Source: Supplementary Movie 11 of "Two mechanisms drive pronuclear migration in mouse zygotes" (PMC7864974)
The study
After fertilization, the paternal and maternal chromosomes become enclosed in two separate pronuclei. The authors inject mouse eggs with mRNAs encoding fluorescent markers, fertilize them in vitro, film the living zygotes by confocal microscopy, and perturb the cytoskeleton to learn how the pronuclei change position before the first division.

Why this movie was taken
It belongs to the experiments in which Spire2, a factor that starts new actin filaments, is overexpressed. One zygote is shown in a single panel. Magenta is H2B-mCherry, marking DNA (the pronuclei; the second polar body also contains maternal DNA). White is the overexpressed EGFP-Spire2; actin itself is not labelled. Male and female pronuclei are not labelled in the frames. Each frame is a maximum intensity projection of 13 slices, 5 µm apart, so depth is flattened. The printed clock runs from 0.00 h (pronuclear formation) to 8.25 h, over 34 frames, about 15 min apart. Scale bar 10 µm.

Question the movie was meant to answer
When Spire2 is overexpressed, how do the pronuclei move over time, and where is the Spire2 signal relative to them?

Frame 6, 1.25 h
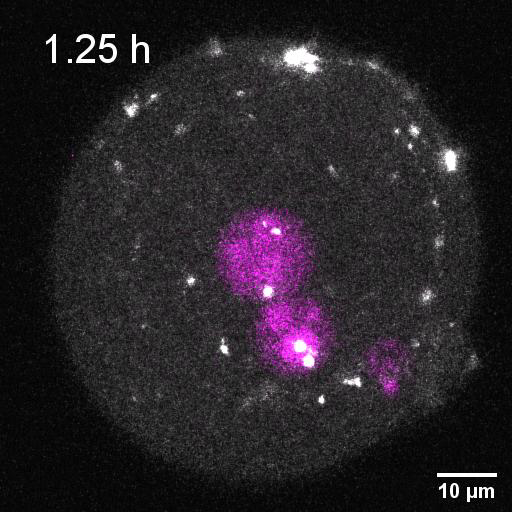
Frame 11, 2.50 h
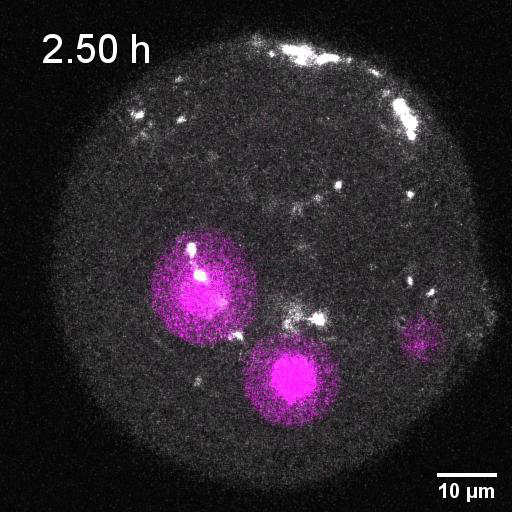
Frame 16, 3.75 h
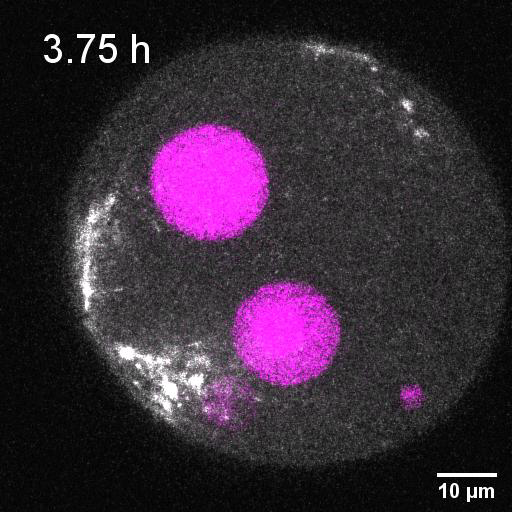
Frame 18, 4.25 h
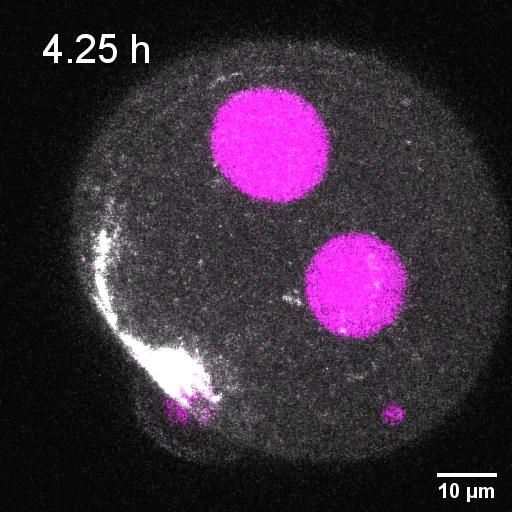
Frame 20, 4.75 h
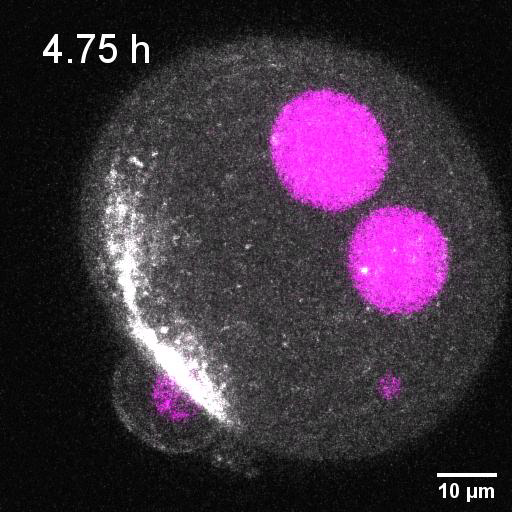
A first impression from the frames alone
The reversal looks like one cell-wide circulation or roll: surface and interior move in opposite directions at matching speeds. Seen: from about 3.00 to 4.00 h (frames 13-17) the polar body DNA crosses the zygote by roughly 28 µm, and the Spire2 mass beside it travels the same way. Over the same hour the larger pronucleus moves about 27 µm and the smaller about 20 µm, broadly the opposite way. The small H2B body also changes course. All slow together once the polar body reaches profile, although the pronuclei drift a little further. Four DNA bodies that start, speed up and slow within the same hour suggest a shared cause. Inference: either the zygote rolls, with the polar body on one face and the pronuclei deeper toward the other, or cortical flow with cytoplasmic return flow carries them. The older Spire2 clusters on the opposite cortex move only about 2 µm while fading, which argues against a simple rigid roll. However, points at the outline move mainly in depth, so a flattened projection tests this weakly. If a shared motion is responsible, the pronuclear reversal is not in itself evidence of a local push on each pronucleus. Known from other work: actin-driven cortical flow and cytoplasmic streaming occur in mouse eggs.

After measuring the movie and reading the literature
Pronuclear "bounce" coincides with polar body sweep
In one mouse zygote with extra Spire2, the polar body sweeps around the cell while the two pronuclei reverse, and the larger pronucleus travels around the cell centre more than toward it, so a shared turning or circulating motion is possible but untested, and old Spire2 patches on the surface that stay put argue against a simple roll of the whole egg.

In this single zygote the pronuclei overshoot, then reverse. The question is whether one common motion carries everything. The decisive tests, 3D registration of the z-stacks and fast measurement of cytoplasmic flow, cannot be done from this projection.

The motions are real. Between 3.0 and 4.0 h the larger pronucleus moves 27 µm, the smaller 19 µm and the polar-body DNA 28 µm broadly the other way. The polar body's angle about the cell goes from 27° to 125° between 2.5 and 4.25 h and then nearly stops. But the bodies do not start and stop together: the polar body leads by about half an hour, at first moving the same way as the pronuclei, which then continue after it slows.

The larger pronucleus stays 17-23 µm from the centre in projection, so it travels around the cell more than inward; the smaller does pass closer, to 11 µm. Treating the four DNA bodies as one rotating frame reproduces their tracks from 3.0 to 4.25 h to 0.68 µm; none of 50 distorted versions does as well, though the best comes close at 0.71 µm. Depth is fitted, not measured. Predicting the pronuclei from the polar body and small body alone works roughly for the larger one and fails for the smaller.

A roll of the whole egg is unlikely. Old Spire2 patches on the upper-right cortex stay within about 2.5 µm while they fade; the fitted turn misplaces them by 19-37 µm. Interior Spire2 spots also hardly move, although their depth is unknown. What survives is a circulation or partial turn, at about 40%, as inference.

The authors' account is equally likely: new cortical Spire2 pushes the pronuclei while the polar body slides separately. New Spire2 appears beside the pronuclei as they turn. In Movie 3 a polar body without Spire2 overexpression swings about 60° over a nearly still interior, so polar-body travel alone proves nothing about the cytoplasm.

None of the seven comparison zygotes in five movies shows the combined pattern, and none contains a reversal. The paper counts five reversing cells; I could examine one. It reports the bounce and the Spire2 event, not the polar-body sweep, in the passages read. Its distance-to-centre plots (Fig. 5) are unaffected by rotation. Supplementary Fig. 5b, which shows this event, was not available. Opposed surface and interior flow is known in mouse oocytes and flow-carried pronuclei in zygotes, so this is at most a new case of a known kind, with cause and flow untested.

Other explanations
1. Independent events: local Spire2-linked push on the pronuclei (the authors' view) plus PB sliding over the surface, about 40%, as likely as the best reading. FOR: paper reports bounce in 5 cells with a new Spire2 event; new Spire2 appears on the left and lower-left cortex beside the pronuclei at f13-16 as they turn; oil droplets accelerate inward near such patches in five cases; Movie 3 PB swings about 60° over a nearly still interior; 0.5 h offset. AGAINST: four-body near-rigid fit would be coincidence; mainly tangential path of the larger pronucleus.
2. Rigid roll of the whole zygote in the zona, about 15%. FOR: four-body fit; PB bump leaves the right edge and reappears lower left. AGAINST: discrete patches stay within about 2.5 µm, misfit 19-37 µm. A rolling, fading band at the limb could imitate stillness, but several separate spots keep their places.
3. Stage drift, refocus or acquisition artefact, about 5%. Uniform drift cannot send bodies opposite ways; the outline centre shifts about 22 px (3.7 µm) over f13-18 and was subtracted. The outline fit may itself be biased by the emerging PB and the clipped right edge.

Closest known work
Nearest opened: PMC7864974 (source, passages opened): same movie and reversal, attributed to a local Spire2-linked push. Left as new: the concurrent PB sweep, the mainly tangential path of the larger pronucleus, and the fit to a common rotation, all n = 1.
PMC4966953 (passages opened): mouse meiosis II oocyte streaming, cortex away from the actin cap, centre toward it. Same: surface and interior oppose. Differs: earlier stage, Arp2/3 cap, no pronuclei.
PMC4725770 (passages opened): actin/Myosin-Vb flows move zygote pronuclei. Same: pronuclei carried by flow. Differs: non-organised flow, no reversal or PB travel in passages read.
PMC8713988 (passages opened): PB base moves with the surface while deeper cytoplasm flows differently; two-cell stage rolls inside the zona. Differs: during and after cleavage, no Spire2.
PMC3128265 (not opened, search abstract only): Spire1/2 with Formin-2 in oocyte division.

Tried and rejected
Rigid fit including old Spire2 patches: rms rises to 2.4 µm, PB misfit 4.4 µm: rejects a whole-egg roll of this kind. Pronuclei plus patches alone fit a small 38° rotation at 0.77 µm but need a 40 µm radius for the larger pronucleus, outside the cell. Pronuclei alone: unconstrained depth ran to impossible values, no information. Out-of-sample prediction from PB + small body: partial, fails for the smaller pronucleus, and worsens to 5-7 µm if extended to f20. PB brightness as a depth cue: useless, H2B rises over time. Interior Spire2 spots: nearly still, which speaks mildly against circulation; depth unknown and they fade by f15-16. Simultaneous start and stop: rejected. PB swing as proof of roll: rejected by Movie 3.

